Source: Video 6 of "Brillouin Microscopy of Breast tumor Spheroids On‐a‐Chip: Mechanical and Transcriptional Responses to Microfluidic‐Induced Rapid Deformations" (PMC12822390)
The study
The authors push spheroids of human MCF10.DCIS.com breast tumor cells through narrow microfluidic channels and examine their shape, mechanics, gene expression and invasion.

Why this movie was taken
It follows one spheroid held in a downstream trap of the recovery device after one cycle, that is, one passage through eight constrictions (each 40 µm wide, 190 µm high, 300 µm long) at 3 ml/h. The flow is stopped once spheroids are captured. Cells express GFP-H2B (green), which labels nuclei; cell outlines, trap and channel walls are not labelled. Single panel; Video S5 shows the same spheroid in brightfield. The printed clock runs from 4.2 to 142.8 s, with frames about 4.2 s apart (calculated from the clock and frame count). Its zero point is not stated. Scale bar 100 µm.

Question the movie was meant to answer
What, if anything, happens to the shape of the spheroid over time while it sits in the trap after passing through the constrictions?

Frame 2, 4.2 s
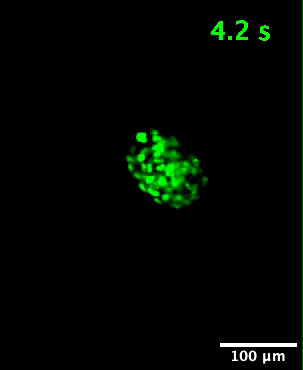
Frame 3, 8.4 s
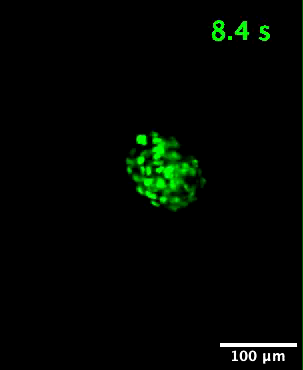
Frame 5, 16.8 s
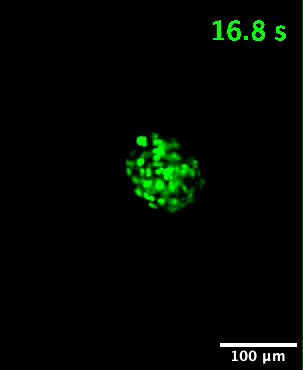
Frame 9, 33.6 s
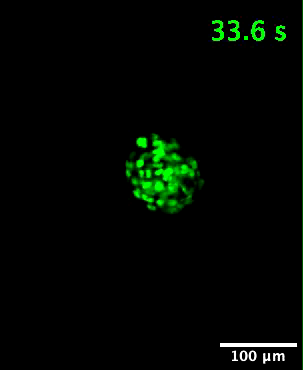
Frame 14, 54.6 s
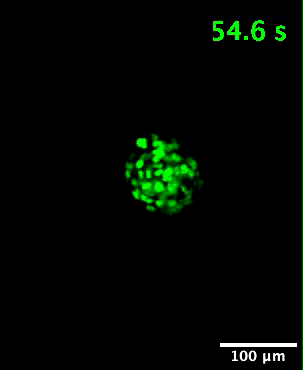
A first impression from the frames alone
Rounding within seconds, fastest at the start and decaying, with cells keeping their neighbours. The frames show most of the widening between 4.2 and 16.8 s, slower change to about 33.6 s, and the same identifiable nuclei in the same order. Neighbour exchange and cortical-tension-driven flow of cells usually take minutes to hours, so stored elastic strain released against internal drag is the likelier cause. The steep start followed by a slower tail hints at two dissipative processes, for example recoil of cells and fluid moving between them, which the background does not describe. Fading of the flow that pressed the spheroid into the trap could give the same curve, and the earliest recovery was missed because the spheroid arrived before the first useful frame.

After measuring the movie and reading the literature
Squeezed tumor cell ball rounds up, neighbours kept
After being squeezed through narrow channels, a ball of breast tumor cells becomes rounder quickly at first and then more slowly over about a minute, and nearly all tracked cells keep their neighbours, as in a damped elastic body.

Three tests that would settle the cause are missing: an unsqueezed spheroid in the same trap, a contractility inhibitor during recovery, and a record of flow in this movie. The cause is therefore inferred.

What is seen is clear. The outline of the nuclei falls from an aspect ratio of 1.42 at 4.2 s to 1.24 at 16.8 s, 1.19 at 33.6 s and 1.12 at the end. That is 58% of the aspect-ratio change, but only about half of the widening, by 16.8 s. Brightfield film of the same spheroid agrees.

The cells move as one deforming body. For 22 tracked nuclei, one uniform strain explains 89% of relative motion up to 33.6 s, and 54 of 54 neighbour links survive; 52 of 54 last to the end. This is one spheroid in one plane. Later, uniform strain explains only 52%, so rolling or uneven swelling enters the tail.

Could fading flow give the same curve? In Video S4, five of seven usable newly trapped spheroids become rounder within 2.1 to 3.5 s. During the first half of the fall, other objects still cross the field at millimetres per second for four of the five; for the fifth they are seen only just before and about a second after. Settled spheroids measured in the same way stay flat, four of four. Stopping the flow is thus not required there. Spheroids are also elongated in flight. Against this, two spheroids lengthened while entering the trap, so capture may add strain, and S4 is coarse and stretched. In the present movie the spheroid also backs out of the gap by about 9 um, and a particle still drifts by near 80 s.

Damped elastic recoil remains the best reading, at about 70%. The two suggested processes are not established: a double exponential and a power law fit equally well.

The paper already states recovery within 10-20 s, and Figure S11b plots the steep fall and the slow tail in 21 spheroids, with the tail showing that 20 s is not complete. Figures 4, S10 and S20 add no shape kinetics. Fast, mainly elastic retraction over tens of seconds, with backflow ruled out, was reported for three cell lines including MCF10A (PMC10045894). What is left is the map of kept neighbours in one spheroid and the early start under flow in five. The finding is real, sensibly read, and mostly already in print.

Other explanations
(1) Elongation made or added by trap impact and flow pressure: about 20% as main source in S6. For: B and D lengthen at capture; in S6 the right edge withdraws 208 to 201 px, about 9 um, and debris crosses the pocket at 79.8-84.0 s, about 12 um/s by eye, so flow was slow but not zero. Against: rounding under flow in S4. Even so, release would still be elastic recoil; the rival concerns where the strain came from. (2) Rotation or focus change: not for frames 2-9 (89% affine, -1.4 deg, brightfield agrees); likely in part of the tail (52% affine). A rotates about 40 deg in S4, so its fall may be partly a view effect. (3) Neighbour exchange: against, 54 of 54 links kept, 2 of 54 lost by the end. (4) Active cortical contraction: untested; about 10%. (5) Two distinct processes such as recoil plus fluid movement: untested, and a power law fits as well.

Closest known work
PMC12822390 (source, opened in part): same experiment and plotted time course; no nuclear strain map, no fit. PMC10045894 (opened), nearest other: HEK293T, NIH3T3 and MCF10A spheroid tongues in a microfluidic micropipette chip retract fast and mainly elastically, taking tens of seconds, even with 100 Pa kept on to exclude backflow. Same conclusion and similar control; differs in local tongues, no nuclei tracked. PMC11061759 (opened in part): spheroid creep under compression within seconds, Burgers model; loading, not release. PMC13197843 and PMC9072532: search listing only. Left as new: only the near-uniform strain with kept neighbours in 1 spheroid and the sub-4-second start in 5 spheroids under flow.

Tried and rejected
Two time constants as proof of two processes: rejected, power law ties. End of flow as necessary cause: rejected for the S4 spheroids with concurrent motion (4 of 5). Counted against: B and D lengthen on capture; C goes 1.15, 1.23, 1.15 after arrival; D drops from 1.30 to 1.13 about across the clock splice. H unstable; S4 exponential fits did not converge sensibly for B and H. AR jumps near 3.55 s in A and B are the splice between about 4 and 17 s on the clock, not events. My first flow check could have counted the captured spheroids themselves, so it was redone with linked tracks. A check returned nothing and was rerun. Debris counting in S5 was swamped by compression noise at walls.

